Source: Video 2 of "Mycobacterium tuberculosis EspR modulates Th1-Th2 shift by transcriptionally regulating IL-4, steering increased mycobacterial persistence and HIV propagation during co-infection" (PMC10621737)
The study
The authors study EspR, a transcription factor secreted by Mycobacterium tuberculosis (Mtb), and what it does in human host cells during mycobacterial infection and HIV co-infection. As a surrogate for Mtb they use Mycobacterium smegmatis carrying either mCherry-tagged Mtb EspR or the vector pMSP12::mCherry as control.

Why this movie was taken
It is part of the live confocal imaging of infected THP-1 cells (human monocytic line, used as macrophages). Blue is Hoechst, a DNA dye marking nuclei. Red is taken to be mCherry: EspR-mCherry in the EspR strain, or mCherry from the vector in the control. The file has no caption or strain label, so which strain is shown is unsure; the EspR strain is likely. Single merged panel, apparently a screen recording of the microscope software. The methods state one image every 30 s for 30 min to 1 h; no clock or scale bar is visible, and playback repeats some frames.

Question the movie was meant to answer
Where is the red signal in the infected cells relative to the blue-stained nuclei, and does this change over time?

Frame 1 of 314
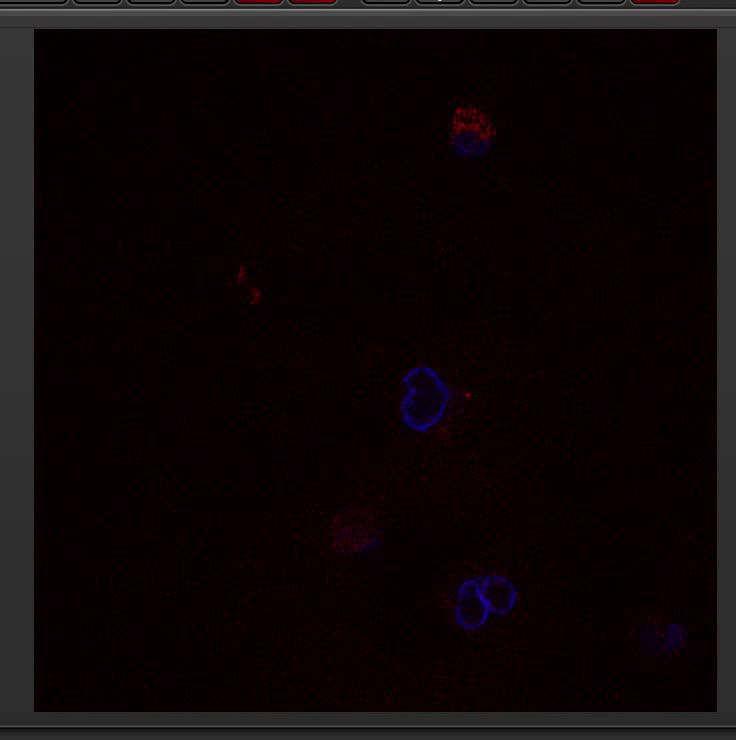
These are THP-1 macrophages that have met *M. smegmatis*, with Hoechst marking host DNA and mCherry marking either EspR or, in the control strain, the vector's fluorescent protein. Macrophages normally engulf mycobacteria into phagosomes, so bacterial protein should start out in the cytoplasm, enclosed by membrane. EspR binds DNA and regulates genes inside Mtb, and it is reported to be secreted, although one study found it outside cultured Mtb only once cells were lysing [PMC3315491]. To act on host genes it would have to leave the bacterium and phagosome and then enter the nucleus, and the movie tests whether mCherry does this.

In this opening view, mCherry is mainly outside the nuclei. One cell carries a heavy granular load capped to one side of its faint nucleus, probably many bacteria or vesicles. A single compact punctum, perhaps one bacterium or phagosome, lies just off an indented, monocyte-like nucleus whose interior shows no clear mCherry. Two touching nuclei, from either one binucleate cell or two neighbours, are similarly clear. Hoechst outlines these three nuclei as rims, consistent with dense chromatin at the envelope, though weak staining or display settings could exaggerate this. Another cell has diffuse mCherry beside and partly over weak Hoechst signal; free protein, autofluorescence or an out-of-focus cell could explain it. A cell near the field edge has a small Hoechst patch with a few mCherry grains beside it. Two small mCherry clumps lack a visible nucleus and may be extracellular bacteria.

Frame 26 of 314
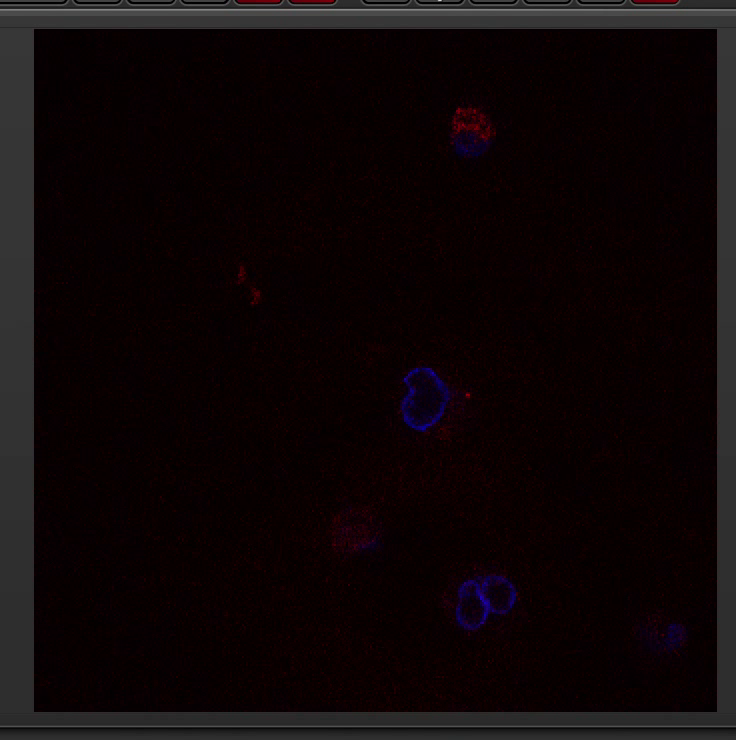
The macrophages show no change because these frames repeat one acquired image: even the random grain between the cells is carried over. No biological time passes, so the fixed punctum beside the indented nucleus does not show that a bacterium or vesicle is tethered, and the unchanging granular cap does not show that phagosomes have stopped moving.

The view does fix where things are at one moment. The indented nucleus and the paired nuclei have interiors free of clear mCherry, the granular cap lies against one side of its nucleus, and the diffusely labelled cell has haze partly over weak Hoechst signal. Its slight flicker is compression and not protein moving. Whether mCherry enters nuclei, quickly or slowly, cannot be judged from this stretch.

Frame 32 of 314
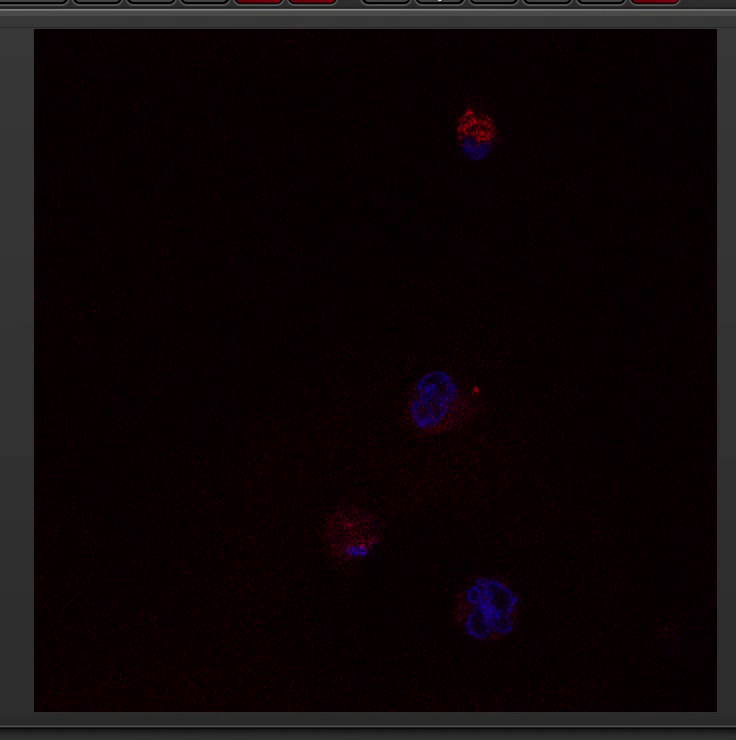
The recording jumps here to a different acquired image of the same macrophages: after a long unchanged stretch, everything changes between two frames. Nuclear remodelling cannot be read from such a jump, which may span time, depth or both. The two small mCherry clumps vanish, the cell near the field edge loses its Hoechst patch, and the indented nucleus is replaced by a smaller folded one with internal chromatin, as expected if the section now grazes the nuclei instead of passing through their middles.

The "paired nuclei" are now linked by central Hoechst signal, so they may be lobes of one folded nucleus. A faint mCherry haze flanks the indented nucleus on the side of the punctum, which lies at the haze's edge; this probably places that bacterium or vesicle within or against the cytoplasm. The haze also covers the nucleus itself, about as strongly as the cytoplasm beside it. Cytoplasm above or below a grazed nucleus would do this, as would protein in the nucleus, so this view alone cannot exclude nuclear mCherry. In the diffusely labelled cell, DNA forms a compact patch at one margin, with most mCherry beside it.

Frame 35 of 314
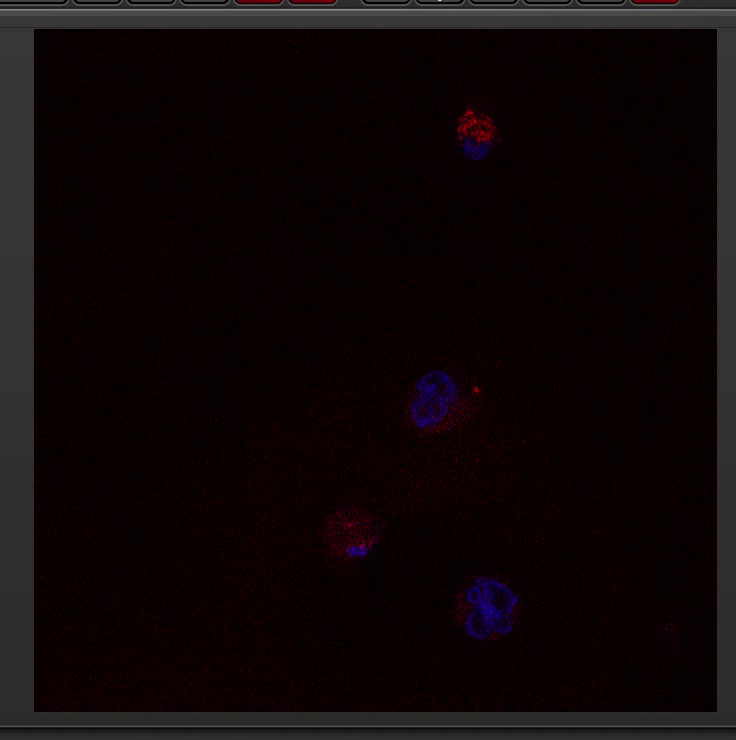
The macrophages do not change because these frames show a single acquired image. The folded nucleus, the haze and punctum beside it, the granular cap and the diffusely labelled cell's marginal DNA patch are all one moment seen again.

The stillness therefore says nothing about phagosome transport or nuclear import, and it cannot tell whether the preceding jump was in depth or time. Within this moment, mCherry haze lies over the folded nucleus as well as beside it, while the many-lobed nucleus has a haze at its flanks that probably marks a narrow rim of cytoplasm. Its DNA-poor hollows are dimmer than its Hoechst-rich regions in the mCherry channel.

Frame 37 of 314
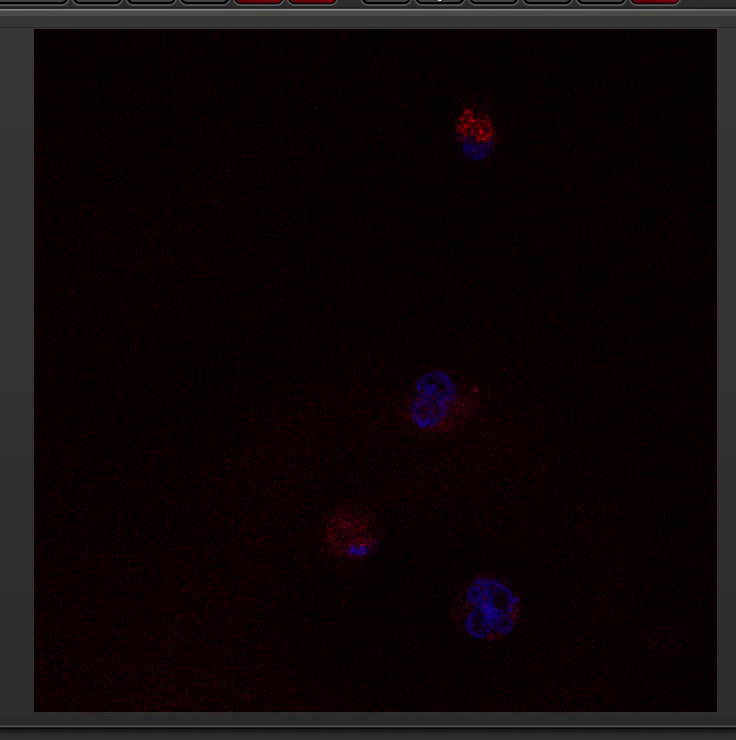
The indented nucleus now resolves into two joined, rim-stained lobes with a narrower waist, while the mCherry punctum beside it loses nearly half its brightness without moving toward it. The many-lobed nucleus also shows a slightly more open, DNA-poor hollow. This is one acquisition step, about 30 s if the stated interval applies. Small changes in separate cells at once fit a small shift in depth: the section probably passes through another level of each folded nucleus and toward the edge of the bacterium or vesicle.

The punctum's dimming could instead reflect loss of protein, but the haze beside it does not brighten. The mCherry signal over the nucleus rises only slightly, while background mCherry also rises in cell-free areas, so release and import are both unsupported. The granular cap and the diffusely labelled cell keep their mCherry mainly beside DNA.

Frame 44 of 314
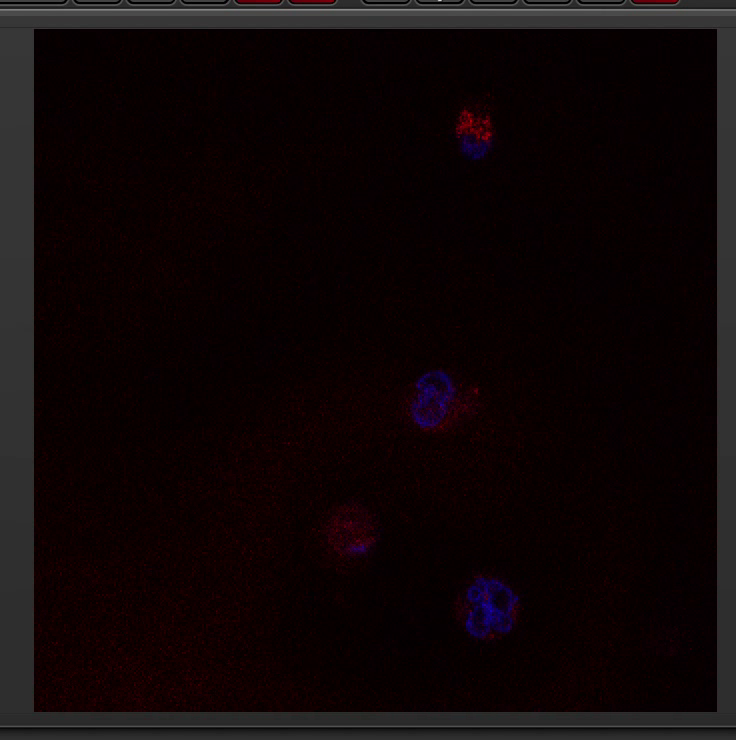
The heavily loaded macrophage keeps its mCherry granules on one side of its nucleus, but their pattern within the cap changes: the group looks flatter and more compact, and individual granules can no longer be matched with confidence. Bacteria or vesicles jostling in the crowded cytoplasm could do this, and so could sectioning a different layer of the same cluster. In the diffusely labelled cell the DNA patch thins and dims, as expected if that nucleus is leaving the section. The other nuclei keep their outlines, so this may be movement of one cell and not only a shared change in depth.

Beside the two-lobed nucleus, the punctum stays about as dim as before and does not approach. The haze extends over the nucleus's fuller lobe at about cytoplasmic strength, so this lobe cannot be called free of mCherry; overlying cytoplasm is the simplest reading of a small, grazed nucleus. The many-lobed nucleus keeps its DNA-poor hollows. A spot of mCherry between its upper lobes could be cytoplasm in a fold, so it is not good evidence of nuclear entry.

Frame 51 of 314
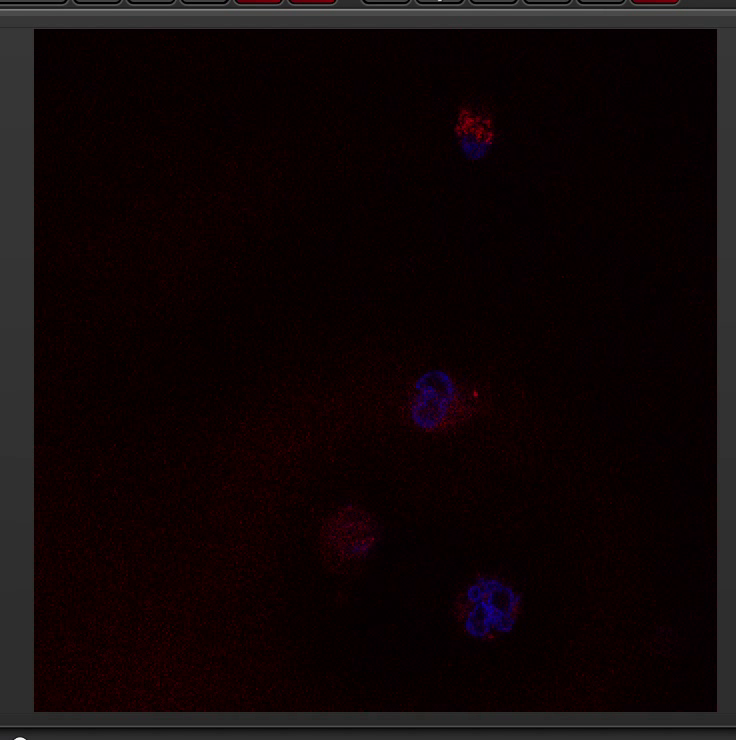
The punctum beside the two-lobed nucleus becomes compact and bright again near the same place, so its earlier dimming was probably the bacterium or vesicle slipping partly out of the optical section. Permanent bleaching or emptying of its mCherry, which I had left open, is now less likely. It makes no progress toward the nucleus, though it shifts slightly along the nuclear flank.

The mCherry haze over the nucleus's fuller lobe is now at least as strong as the haze beside it. Background mCherry in nearby cell-free areas is higher too, so part of this is probably out-of-focus light, and cytoplasm above or below the thin nuclear cap could supply the rest. It is not evidence of import, but neither is the nucleus clear.

In the diffusely labelled cell, the marginal DNA patch fades in steps to a faint smear while the haze persists. Their greater apparent mixing comes mostly from lost Hoechst signal, as expected when a nucleus leaves the section. The granular cap stays on its side. The many-lobed nucleus keeps DNA-poor hollows that are dimmer in mCherry than its stained regions.

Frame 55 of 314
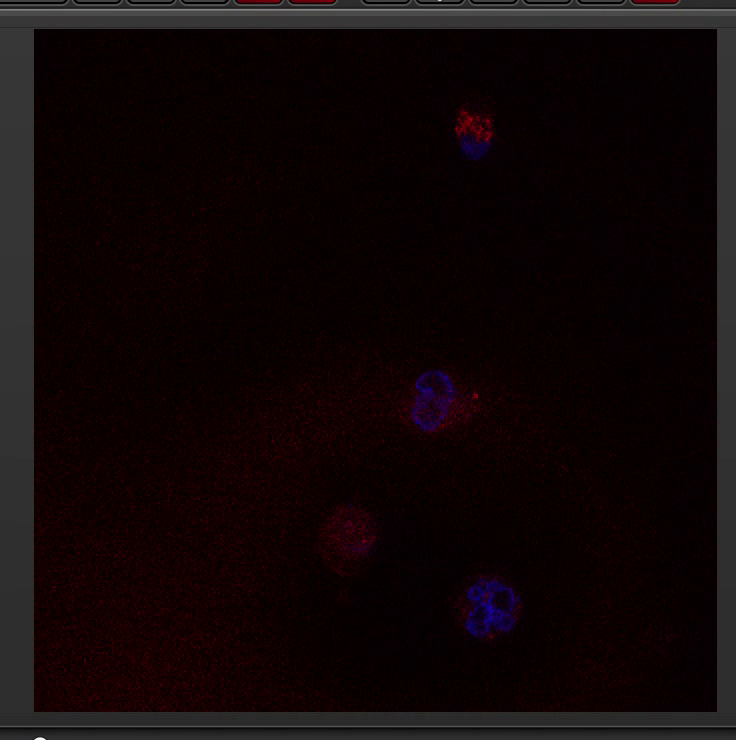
The macrophages pass through only one new image here, so little biological time elapses and no steady movement can be read. The punctum beside the two-lobed nucleus stays compact and nearly as bright, at the outer edge of the granular haze. The bacterium or vesicle therefore holds its recovery for now, which agrees with a particle shifting slightly in and out of the section better than with one that has released its protein.

The two-lobed nucleus shows a clearer ring in one lobe and more evenly stained chromatin in the other, while the granular cap flattens slightly against its nucleus. A small difference in depth would do this, although granules shifting within the cytoplasm could contribute to the cap's change. In the evenly stained lobe, mCherry signal matches or exceeds the haze outside it, but cell-free background rises over the same step. In the diffusely labelled cell, the DNA remnant fades further under a persistent haze. Neither overlap can be read as nuclear import.

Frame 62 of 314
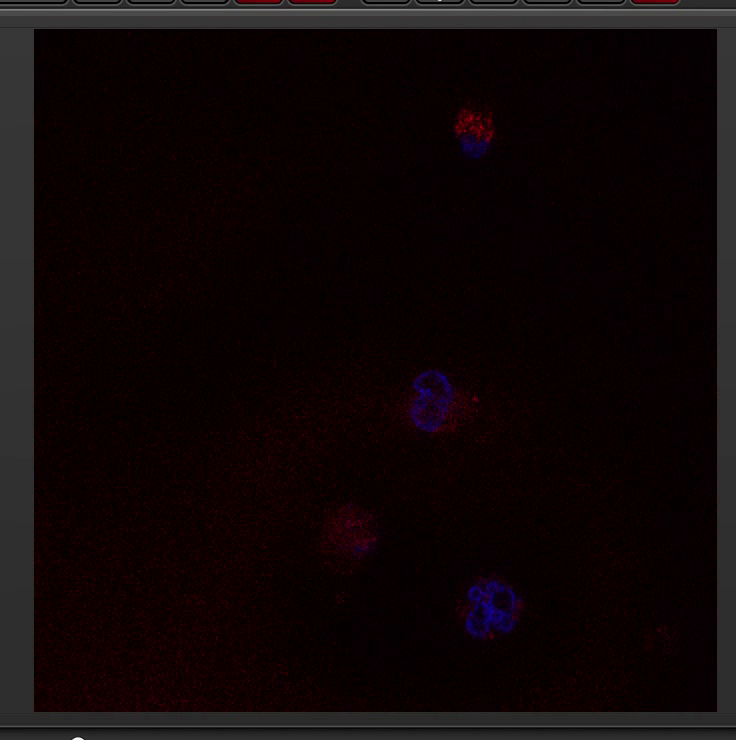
The punctum beside the two-lobed nucleus dims again without approaching, so the bacterium or vesicle probably slips partly out of the section once more. It is also lower along the nuclear flank than at first, a slow slide parallel to the nucleus and not a step toward it.

The two-lobed nucleus shows a smoother joined outline with a hollow in each lobe. Its fuller lobe still carries mCherry signal as strong as the haze outside. Both weaken together as background mCherry falls in cell-free areas, so the weaker haze does not show that cells are clearing or exporting protein.

Faint mCherry grains emerge below the diffusely labelled cell and in the cell near the field edge, where Hoechst is very weak. They probably lie in material only partly in the section. In the diffusely labelled cell, Hoechst at the margin becomes slightly more distinct as its haze weakens a little; a partial return of that nucleus to the section would explain this. The granular cap stays on its side of its nucleus, and the many-lobed nucleus keeps its DNA-poor hollows.

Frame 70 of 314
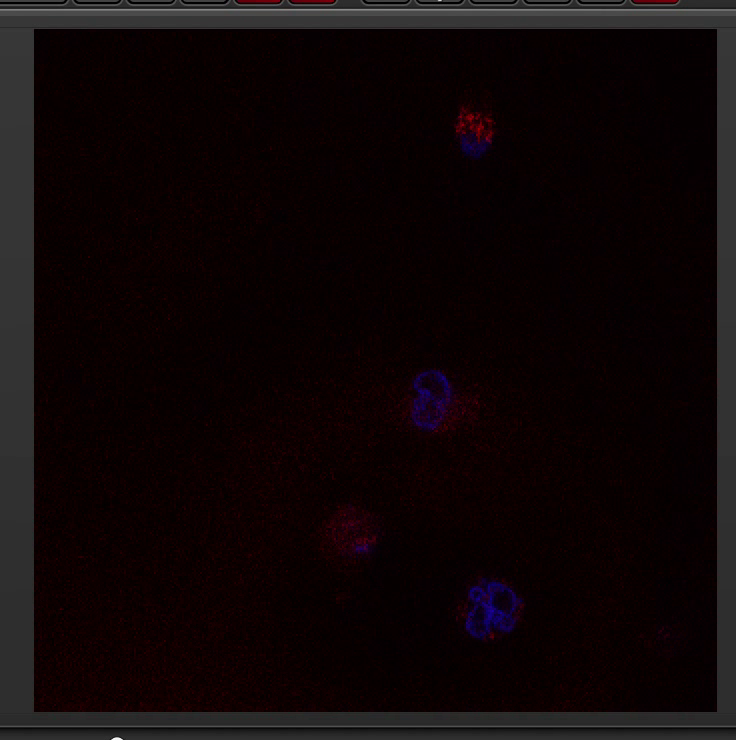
The diffusely labelled cell's marginal DNA patch comes back as a compact, brighter spot, with a few mCherry grains next to it. This supports the earlier view that its fading was a nucleus leaving the section and not loss of DNA; the grains border the patch, so this contact is not evidence of nuclear entry.

The punctum beside the two-lobed nucleus fades at the same time, until it can hardly be separated from the haze. One structure gains as the other loses, so a focus change shared by all cells in the same direction does not explain both; the bacterium or vesicle probably shifts in depth within its own cell. Release of its protein is unlikely, because the haze does not brighten and the signal over the nucleus weakens slightly. The punctum also continues its slow slide along the nuclear flank.

The granular cap looks coarser but stays on its side of the nucleus. The many-lobed nucleus keeps its largest hollow relatively dim in mCherry, with mCherry grains at its outer edge, probably in the surrounding cytoplasm.

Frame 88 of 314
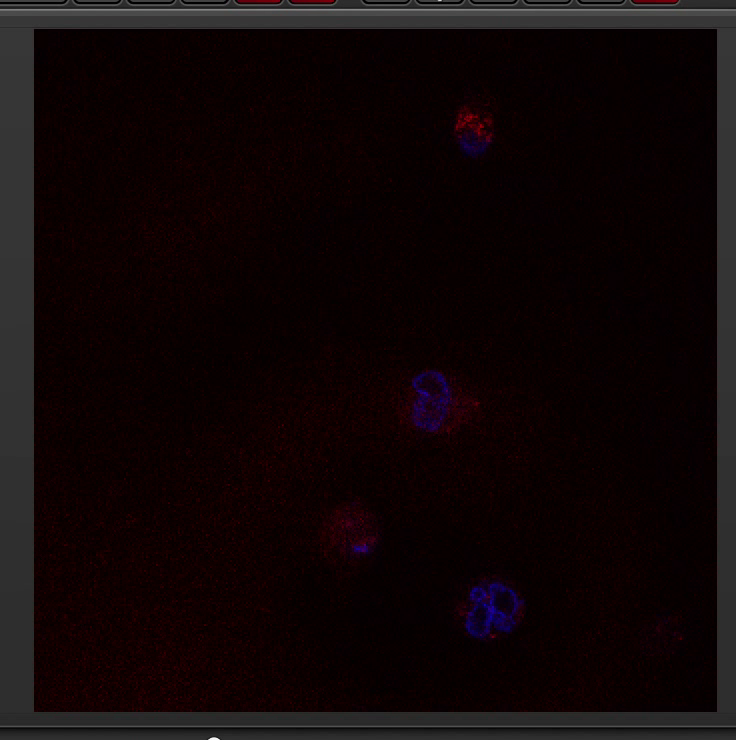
The punctum near the two-lobed nucleus partly returns as a faint spot at the outer tip of the haze. It is not where it began: over the series so far it has slid along the nuclear flank by about a fifth of a nuclear length while its gap from the nucleus stays nearly constant. A bacterium or vesicle moving slowly within the cytoplasm, with small shifts in depth, fits better than one fixed in place; at the stated 30 s interval this slide took about seven minutes.

The haze looks more wedge-shaped and probably outlines cytoplasm on that side of the cell. The nucleus's fuller lobe has textured chromatin and mCherry signal as strong as the haze outside, so this lobe is not clear, although overlying cytoplasm would look the same.

In the diffusely labelled cell, the DNA patch becomes brighter and more compact, while faint Hoechst remains within the haze. Some haze may lie over or under weakly stained nucleus, so this cell cannot settle the nuclear question. The granular cap keeps its side, and faint mCherry grains reappear near the field edge. Background mCherry also fluctuates in cell-free areas, so slightly stronger haze is not evidence of secretion.

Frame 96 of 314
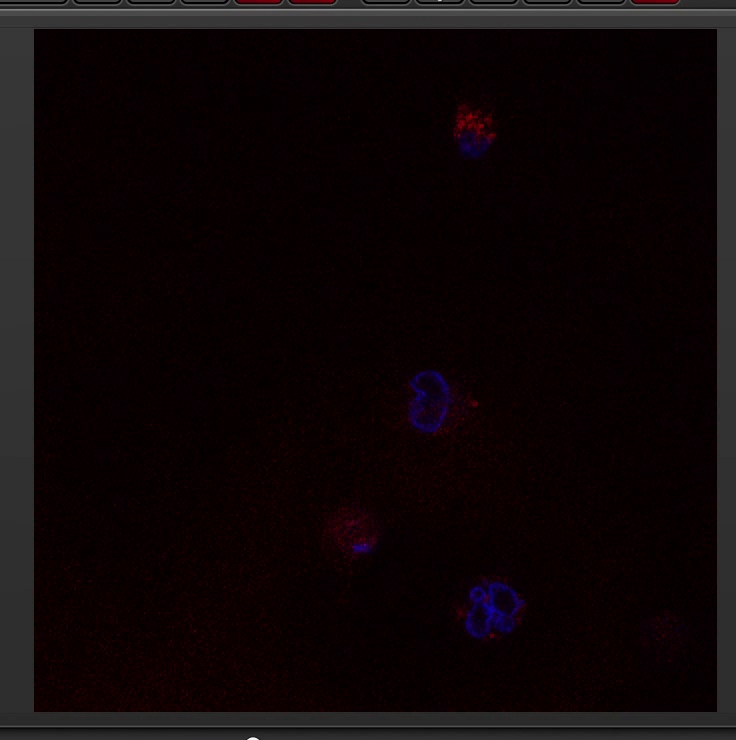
The mCherry signal over the nucleus beside the punctum drops by about half in one late step, as that nucleus comes to show a larger, smooth, kidney-shaped Hoechst rim with a single notch and a paler interior. A section moving from the cap of a folded nucleus toward its middle would cause all of this: less cytoplasm is sampled above or below the nucleus, and its outline widens. Export of protein from the nucleus is possible but would not by itself enlarge the rim. The earlier overlap was therefore probably not nuclear mCherry.

The nucleus is more likely a single body with a deep fold than two lobes. Lobed nuclei are common in leukocytes [PMC5371643]. Its remaining interior signal is about as strong as the surrounding haze. The punctum returns as a compact spot at its usual gap, further along the flank than at first.

The granular cap looks coarser and reaches slightly down the flanks of its nucleus, either through another layer or through granules shifting in the cytoplasm. The many-lobed nucleus shows cleaner rims around dim hollows. In the diffusely labelled cell, the DNA patch holds its place under a patchy haze. Background mCherry drops, so weaker haze does not show protein loss.

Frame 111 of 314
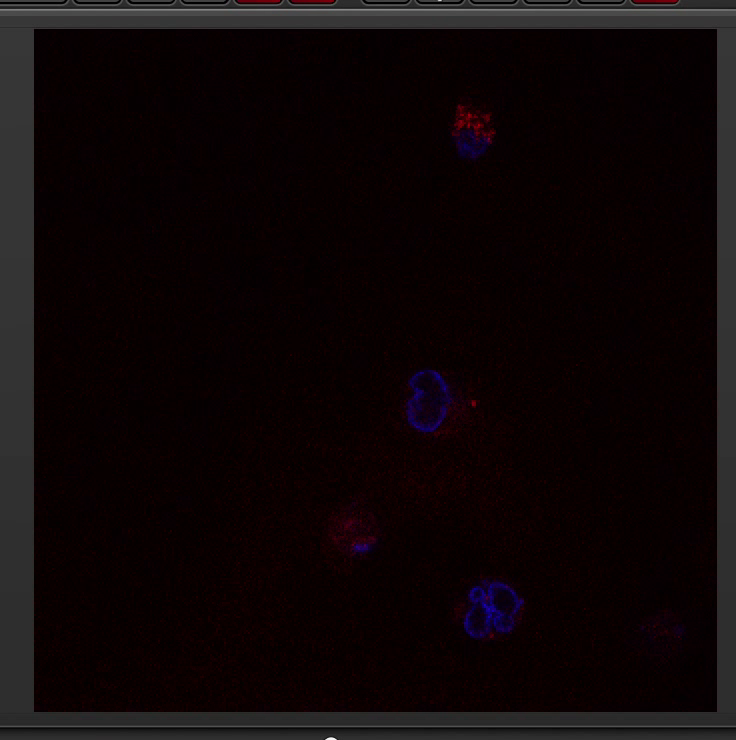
The macrophages change little over this interval. The kidney-shaped nucleus keeps its rim and notch, and the faint mCherry signal left over its interior flickers between weaker than and level with the haze outside, rising when cell-free background rises. It is probably residual out-of-focus light or cytoplasm, not accumulating protein. The punctum stays compact at nearly the same short distance from the nucleus, so the bacterium or vesicle is not being carried inward. The many-lobed nucleus also keeps its hollows, which are now close to background in mCherry.

In the heavily loaded cell, granules shift slightly within the cap, which stays on its side of the nucleus. The diffusely labelled cell's haze varies in texture without a lasting gain over the DNA patch.

The faint mCherry grains near the field edge now have weak Hoechst signal beside them, so they probably belong to a nucleated cell that is coming into the section. Slow or weak nuclear import remains untested.

